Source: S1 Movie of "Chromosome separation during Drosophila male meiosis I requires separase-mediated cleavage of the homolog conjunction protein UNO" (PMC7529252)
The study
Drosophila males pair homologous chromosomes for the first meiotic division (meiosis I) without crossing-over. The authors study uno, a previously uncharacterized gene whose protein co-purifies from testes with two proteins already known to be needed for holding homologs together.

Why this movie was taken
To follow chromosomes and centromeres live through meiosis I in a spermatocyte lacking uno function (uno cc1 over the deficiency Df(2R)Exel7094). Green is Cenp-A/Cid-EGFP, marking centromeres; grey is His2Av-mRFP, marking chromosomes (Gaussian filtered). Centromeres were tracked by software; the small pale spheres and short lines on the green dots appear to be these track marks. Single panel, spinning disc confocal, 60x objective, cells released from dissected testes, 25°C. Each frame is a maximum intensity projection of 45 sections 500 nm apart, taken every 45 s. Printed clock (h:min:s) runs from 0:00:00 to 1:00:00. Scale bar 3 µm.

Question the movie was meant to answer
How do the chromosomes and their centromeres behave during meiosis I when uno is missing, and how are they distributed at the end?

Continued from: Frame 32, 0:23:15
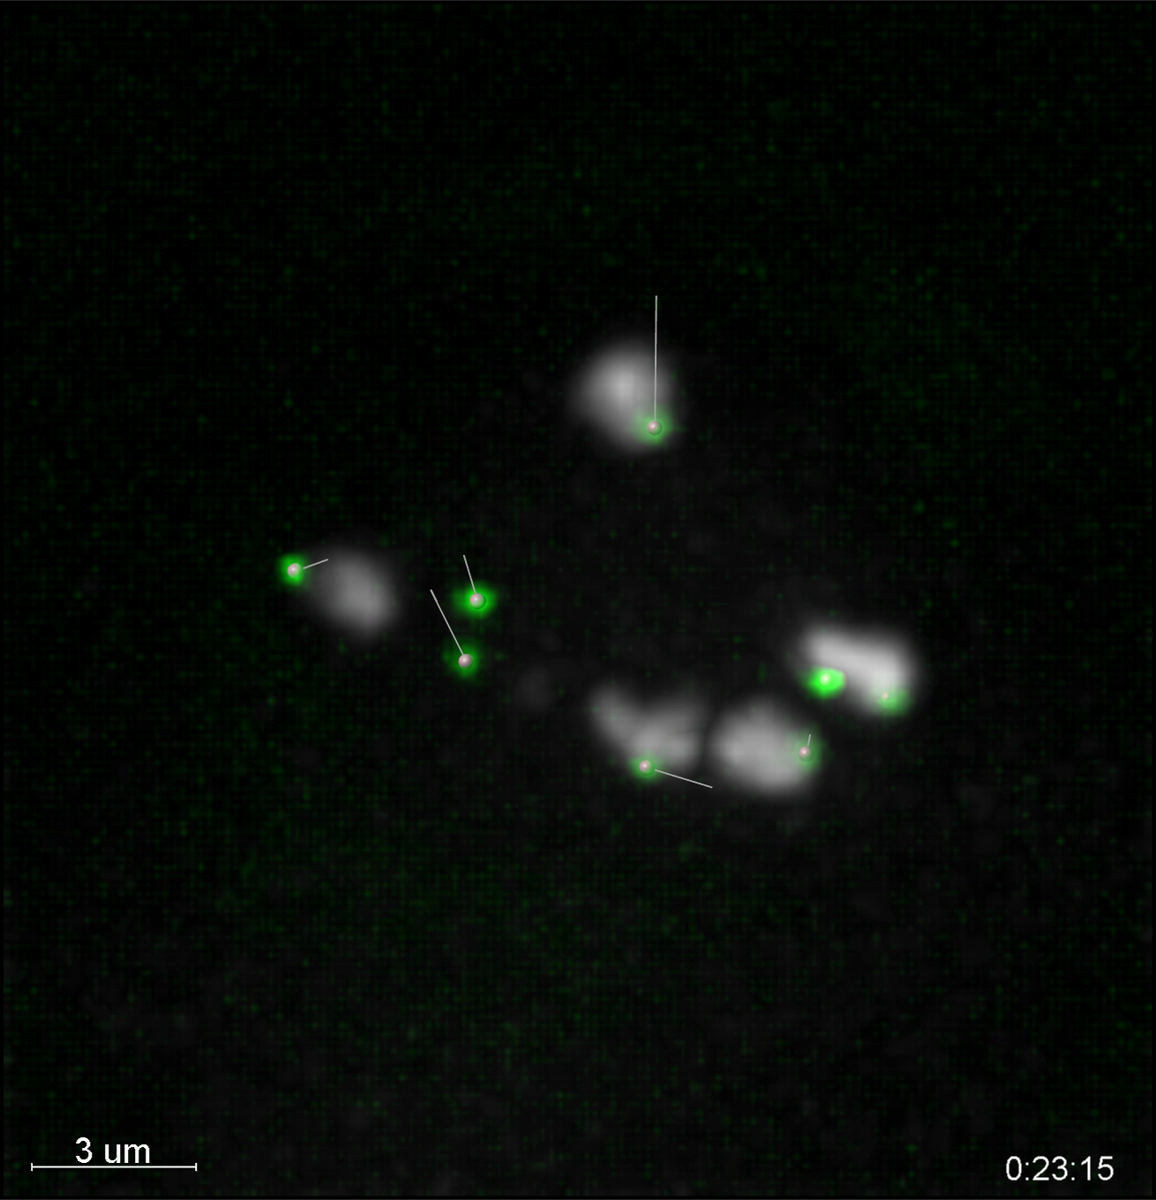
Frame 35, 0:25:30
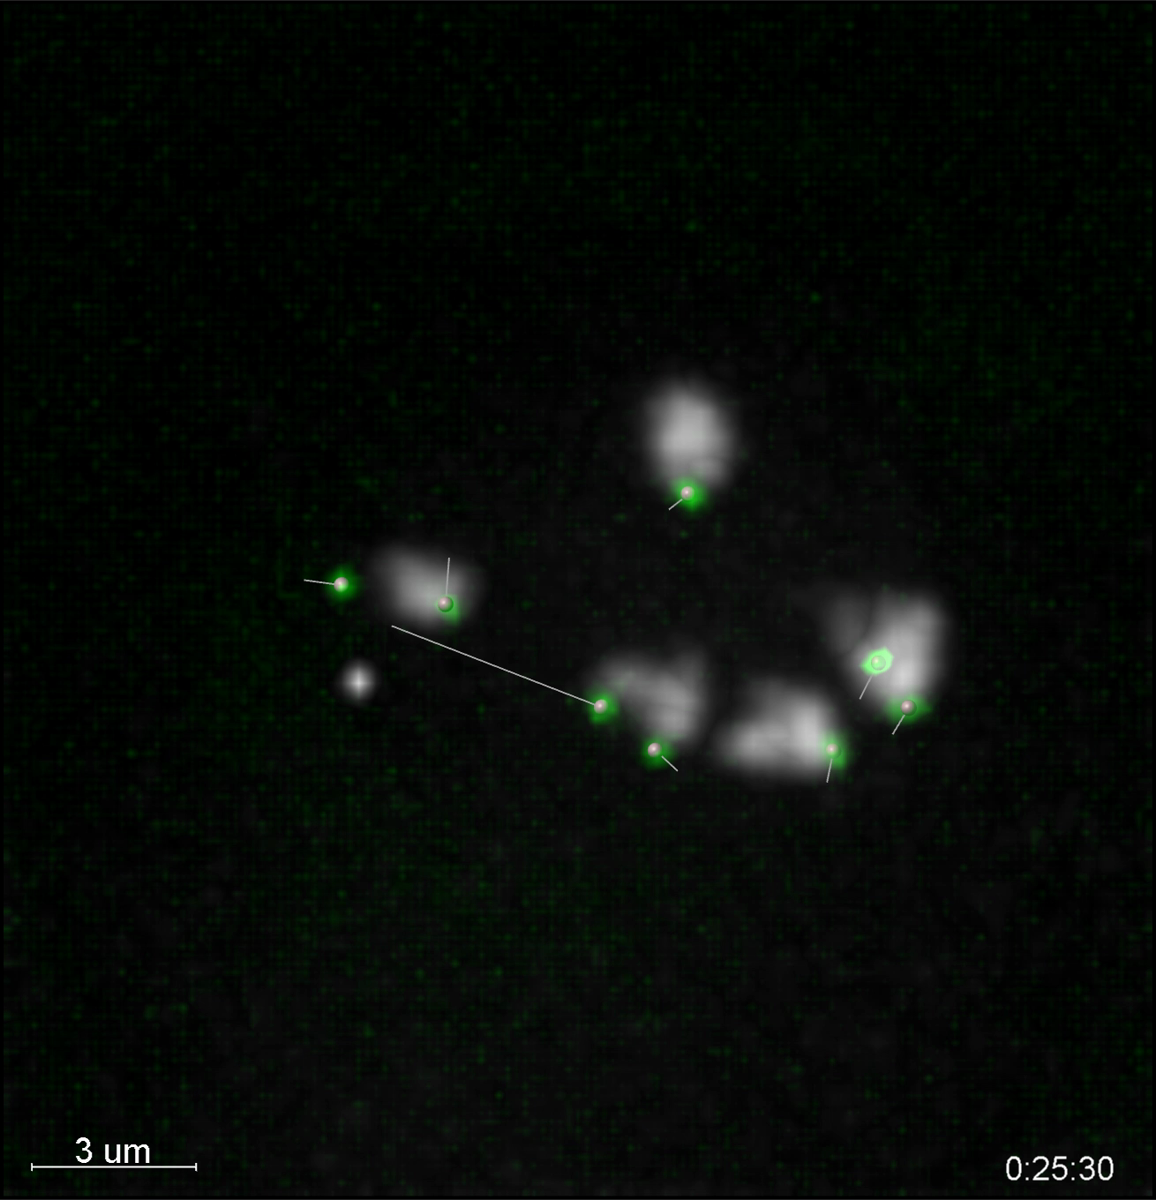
The two presumed fourth chromosomes now move apart, which is against even a loose lasting link; any shared pull was brief. By 0:24:00 one jumps about 2.6 µm to the presumed X while the other stays in the gap. By 0:25:30 the first has shot about 4 µm back to the V-shaped autosome, as the second reaches the X. Rapid release and recapture of single kinetochores would explain this.

The V-shaped autosome's centromere swings over 3 µm to its neighbour, their chromatin overlaps at 0:24:00, and they are separate again 45 s later, so this contact was also transient. The upper autosome moves inward with its centromere leading, as if under one-sided pull.

The X's outer Cid signal again sits clear of its chromatin while another, probably the fourth's, lies on it. That suits an X drawn by its centromere, because the stretch next to the centromere carries little His2Av. A small His2Av spot appears in one frame without Cid, so I would not count it as a chromosome. Eight signals persist, without visible sister separation or anaphase.

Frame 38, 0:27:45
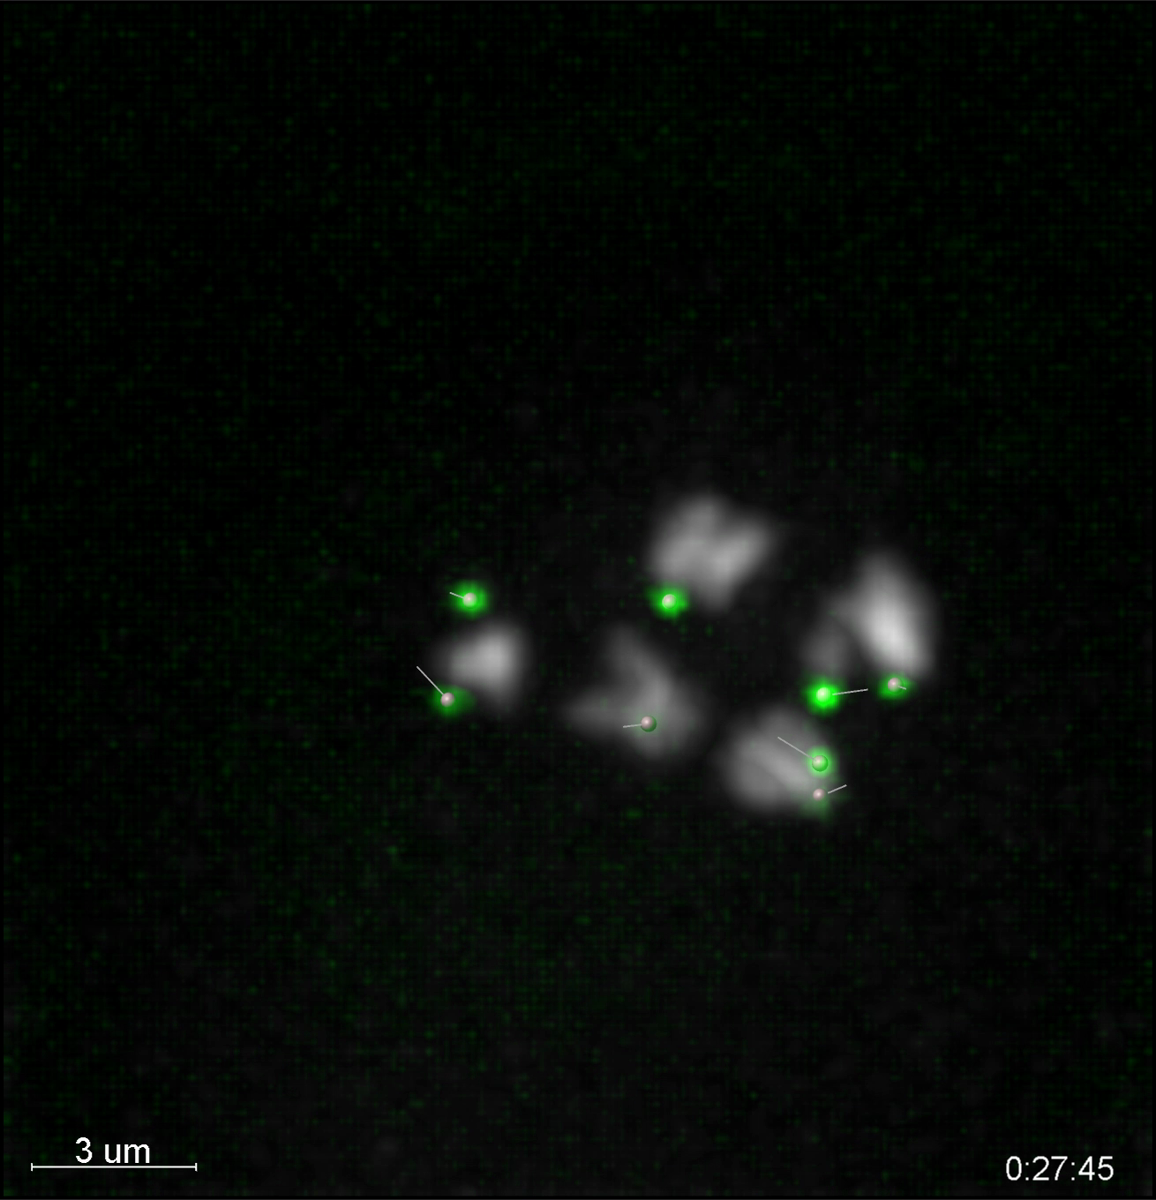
The presumed fourth chromosomes are now far apart, each acting alone, which confirms that no lasting link joins them. One shoots about 4 µm by 0:26:15 from the V-shaped autosome to the next one, shifts to its near side and returns. The other stays by the presumed X, putting about 7 µm between them. The outer left signal is back against the X's chromatin while the other now stands clear, so the outer one is probably the X's own centromere.

At 0:26:15 the V-shaped autosome's centromere also pulls clear of its chromatin, then rejoins it, as expected if a kinetochore is caught and released. The upper autosome follows its centromere about 2 µm inward. The X moves inward too, but no opposed alignment appears.

The right-hand mass resolves into a bright and a fainter lobe, each with a centromere on the same side. The bright lobe has the His2Av of a large autosome. The fainter one carries the brightest Cid signal and is probably the Y, merely lying beside it. Eight signals persist, with no visible sister separation or anaphase.

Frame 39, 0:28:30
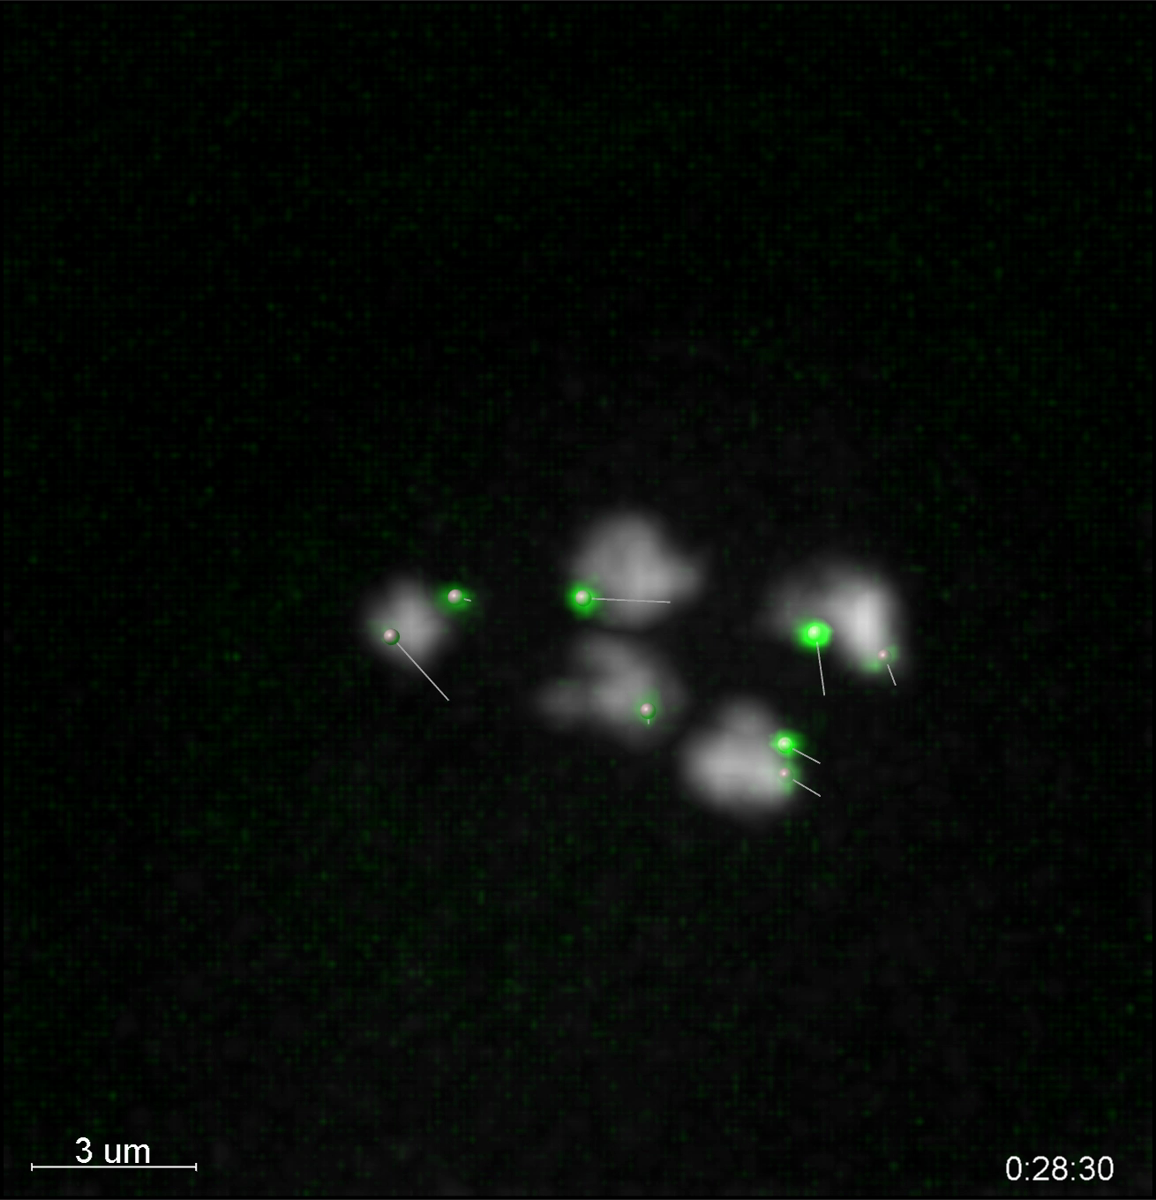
The chromosomes are still in prometaphase I and move one at a time, with no partner responding. The upper autosome slides about 1.6 µm toward the presumed X in 45 s, with its centromere leading and its chromatin trailing as a blunt point. The V-shaped autosome just below hardly moves. This looks like sustained pull on one kinetochore, although the microtubules are unlabelled.

The X reverses its inward move and shifts outward by about 1.5 µm. The outer Cid signal travels with it, while the other stays almost in place and ends up on its inner side. This supports the outer signal being the X's own centromere and the other a fourth's.

The second presumed fourth moves about 0.7 µm in parallel with its neighbouring autosome's centromere, probably through a shared pull or local drift. On the right, the presumed Y's bright centromere draws about 1 µm inward while the autosome beside it moves less, so they are probably not joined. Eight signals persist, with no visible anaphase.

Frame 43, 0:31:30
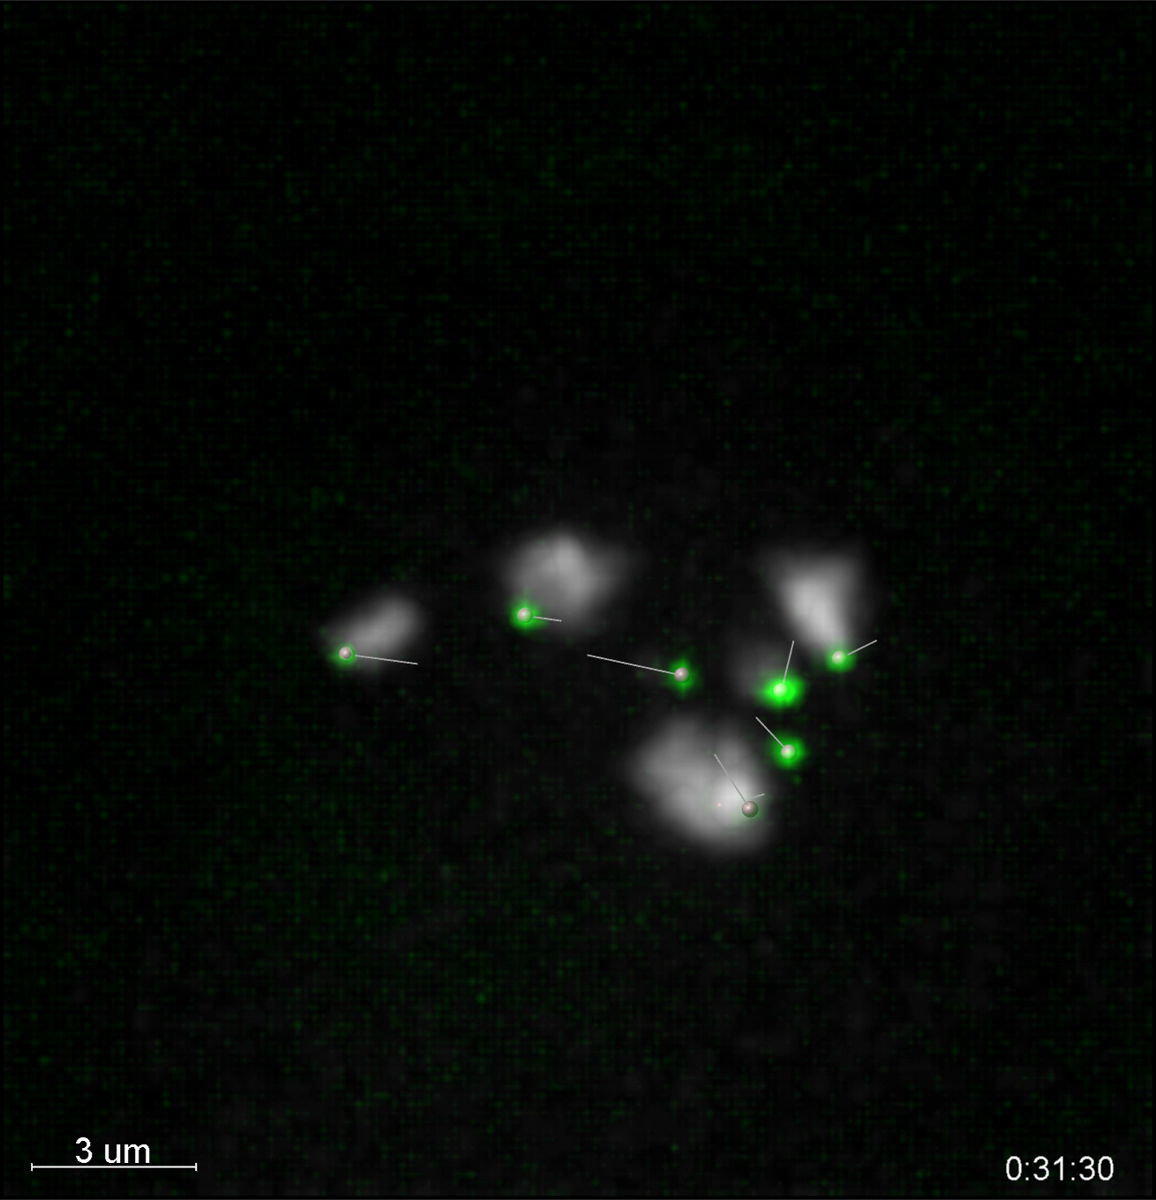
The unpaired chromosomes may be settling into unequal groups, the presumed X and one autosome on one side and most of the set on the other, though I see no clear anaphase yet. The X has stretched with its centromere at the outer tip, and the upper autosome has shifted about 1 µm the same way behind its own. Both look pulled toward one pole of the unlabelled spindle.

The V-shaped autosome goes the other way. Between 0:30:00 and 0:30:45 it swings against the lower autosome, its centromere leading, and by 0:31:30 their chromatin overlaps. It met and left that neighbour before, so contact alone does not show pairing.

The left presumed fourth leaves the X by 0:30:00 and reaches the central gap by 0:31:30; the other pulls clear of the lower autosome, supporting both assignments. The presumed Y's faint body now stands apart from the autosome beside it, with about a twenty-fifth of the visible His2Av around the brightest Cid signal. Eight tracks persist, but one Cid signal is nearly lost over the merged chromatin.

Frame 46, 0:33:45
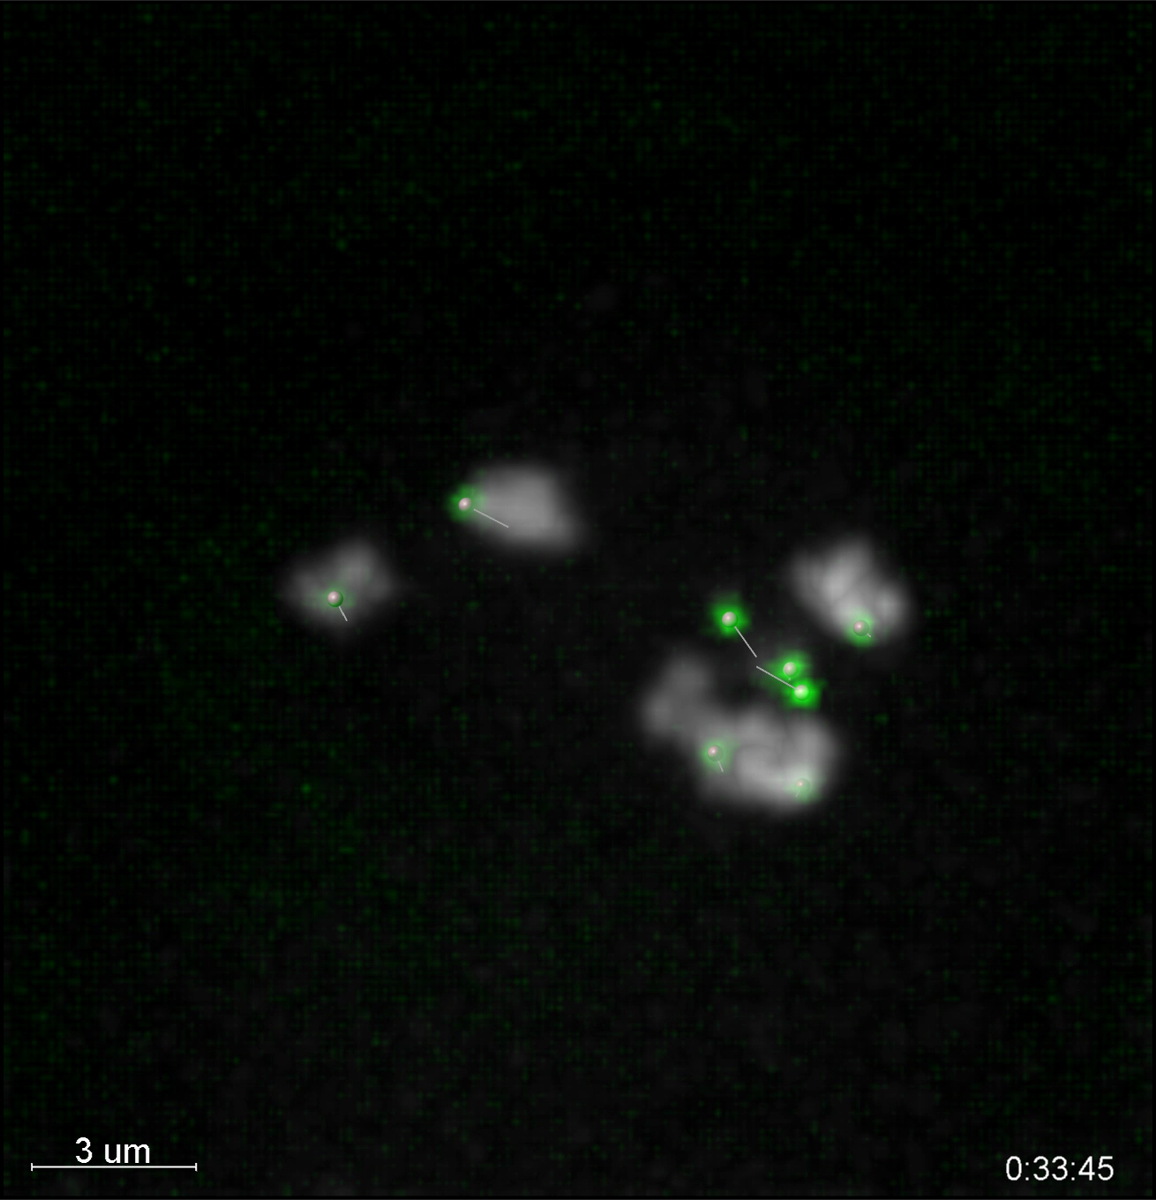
The chromosomes settle further into unequal groups, the presumed X and one autosome on one side and six centromeres on the other, with the gap between them slightly wider. The upper autosome's centromere moves about 2.3 µm from its lower edge to its outer tip in small steps, with chromatin trailing, suggesting sustained poleward pull. The X shifts about 1 µm and its centromere now lies over its chromatin, so it may be pulled partly along the viewing axis. This may lead into anaphase, but similar splits reversed earlier.

The two presumed fourths nearly overlap at 0:33:00, then part to about 1.8 µm: another brief meeting without a lasting link.

The V-shaped and lower autosomes stay in contact, yet both Cid signals are visible again, so the nearly lost one was only hidden. The right-hand autosome moves outward alone. The presumed Y's bright centromere stays between it and the lower cluster, its faint chromatin no longer distinct. With eight signals, sisters probably remain joined.

